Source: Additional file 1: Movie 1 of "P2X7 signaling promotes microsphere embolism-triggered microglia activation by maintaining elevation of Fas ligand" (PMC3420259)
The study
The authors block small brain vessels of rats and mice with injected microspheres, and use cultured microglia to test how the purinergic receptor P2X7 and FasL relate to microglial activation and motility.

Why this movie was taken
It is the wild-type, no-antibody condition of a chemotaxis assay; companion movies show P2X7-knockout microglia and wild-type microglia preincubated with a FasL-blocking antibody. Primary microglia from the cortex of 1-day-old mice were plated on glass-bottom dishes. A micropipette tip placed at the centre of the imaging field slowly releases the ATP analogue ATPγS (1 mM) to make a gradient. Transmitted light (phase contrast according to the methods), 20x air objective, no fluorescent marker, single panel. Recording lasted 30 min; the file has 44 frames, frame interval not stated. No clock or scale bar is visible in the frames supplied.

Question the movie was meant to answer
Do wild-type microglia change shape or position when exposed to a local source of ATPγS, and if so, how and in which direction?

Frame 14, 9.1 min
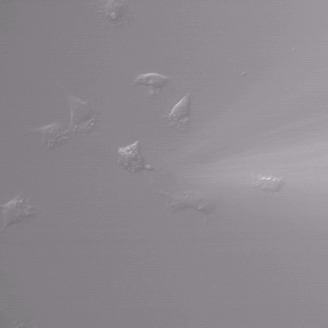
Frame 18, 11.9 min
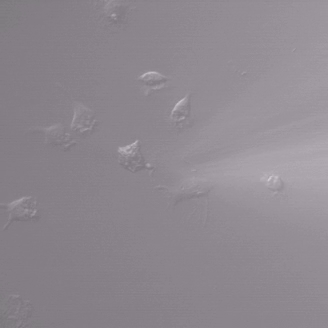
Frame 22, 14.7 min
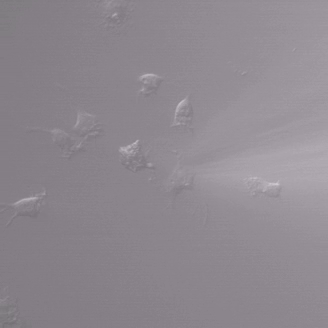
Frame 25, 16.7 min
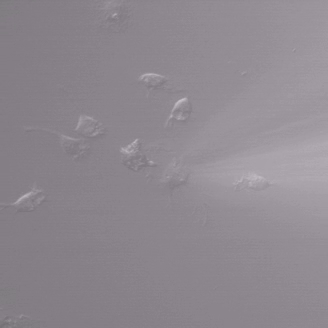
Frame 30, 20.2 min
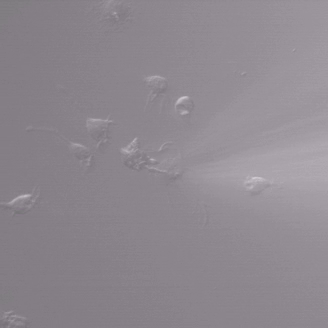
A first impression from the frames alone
An inert cell starts remodelling within a few frames of apparent contact by a neighbour's process. Frames: the angular cell keeps its outline and surface ridges almost unchanged through about frame 22, although it sits near the source while farther cells respond by frame 7. The cell below the tip aims a thin process at the angular cell's short process (frames 18-19) and seems to reach it around frame 20. From about frame 23 the angular cell's ridges rearrange and its outline shifts slightly. The change therefore follows contact better than it follows ATPγS exposure. Inference: contact may wake a quiescent or damaged cell, or the newcomer may be pulling on, probing or beginning to engulf it. This places first contact earlier than the notes did. It is one event, and a late autonomous response is possible.

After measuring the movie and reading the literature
Still cell shifts and turns after neighbour's touch
In the one case seen, a cell that had ignored the chemical source shifted and turned, mostly as one piece, a few minutes after a neighbouring microglial cell appeared to touch it, which fits being pulled better than waking up but does not prove it.

First, the limits. This is one event. Force, attachment, viability and true membrane contact cannot be tested here, and a test of whether the cell's steps follow the neighbour's activity was negative (rho -0.11 to 0.33, all p>=0.14).

Motile microglia crowd toward a pipette releasing ATPgammaS while one angular cell beside the tip stays still. The first reader saw it change soon after a neighbour's process seemed to touch it, and offered waking, pulling, probing or engulfment.

The order of events largely holds. Debris shows under about 0.3 px of drift. The cell's surface pattern is steady through frame 21 (0.98-0.99). A neighbour's edge comes close at frames 14-15 and a process appears to touch at 17-18, earlier than the reader placed it. A creep of 0.8 px starts at frames 15-16, slightly before that touch. At frames 21-22 the cell jumps 0.6-1.8 px, against mean earlier steps of 0.14-0.33.

What follows is mostly one piece moving. The cell turns 6.5 degrees by frame 26 and about 11-15 degrees from frame 30, and its bead sits close to where that rotation puts it. Derotated views show no clear protrusion of its own. But some surface change is real: after alignment the pattern falls to 0.93 at frame 24, 0.90 at 26 and 0.76-0.83 late, in the far half as well as the near one. Overlap by the neighbour cannot explain that alone; tilt, flexing or active change could.

I keep passive displacement by the neighbour as the likeliest reading of this one event, at 0.6. Waking by contact and a late response of the cell itself each remain at about 0.15. The first step points right and slightly up, away from the line to the neighbour's body, which also counts against a simple pull.

Comparison is weak. None of 5 untouched still objects in the knockout and antibody movies changed (0.93-0.99), and the one tethered knockout cell did not change either (0.98-0.99). None is a wild-type match.

The source paper's passages and Fig. 6 show migration and process extension, not this event. The nearest opened paper shows astrocyte processes dragging dead cells. Only the setting is new, so interest is low. A viability dye and two membrane colours would decide whether the target was dead and whether its late surface change was its own.

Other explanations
1) Contact wakes the cell (0.15). For: real residual surface change from frames 23-24, in both halves. Against: movement comes first and is near-rigid; no protrusion by frame 44; the tethered knockout cell stays unchanged (0 of 1). 2) Late autonomous response to ATPgammaS (0.15). For: creep starts before apparent touch; steps do not track neighbour activity; a single event cannot separate coincidence. Against: sudden step and rotation without protrusion. 3) Probing or early engulfment: a purpose for the pull, not a separate cause; compatible, but no cup or uptake is seen. 4) Drift, refocus or other artefact for the onset (0.05): specks exclude drift; global refocus is not suggested by stable speck correlation. Remaining 0.05: pushing, medium flow or other.

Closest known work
Nearest opened: PMC3312890 (passages): astrocyte processes adhere to dead cells and drag them to the cell body in culture. Same: a glial process contacts an inert cell, which then moves. Differs: astrocytes, free-floating corpses, and dragging that is evident there but inferred here. PMC7262594 (opened, passages): Drosophila macrophage filopods draw material in, with uptake. PMC3791455 (opened, passages): macrophage filopodia hold surface-bound E. coli without moving them until a lamellipodium arrives; cites earlier work on filopodia pulling targets. PMC9674339 (opened, passages): microglial branches engulf neurons in zebrafish; no dragging passage found. PMC11524473 (opened, but retrieved passages were uninformative; abstract): microglia clear microglial debris. PMC4585148 (abstract only): microglial traction forces. PMC1913848 (not available). Left as new: only the setting, one microglial cell apparently turning an adherent still cell in an ATPgammaS gradient; not found in the searches made.

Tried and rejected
Rejected from my first report: that the bead step locates the pull (the bead fits whole-cell rotation), and that overlap explains the texture loss (the far half loses it too). The neighbour-activity test was negative. Texture control: active cells at lag 6 gave 0.82, 0.85, 0.18, 0.82, 0.31, all 5 of 5 below the angular cell's 0.90 from frame 20, but three only narrowly, so the measure separates strong remodelling only. The angular cell's own pre-contact value at lag 6 is 0.96, and 0 of 5 untouched objects fell below 0.93, so 0.90 is a real fall. A slow top-edge cell changes without visible contact (0.64-0.79) but is never still, so it is not a clean control. First speck tracking failed and was replaced; a phase-correlation script failed; retraction fibres serve as reference only late.

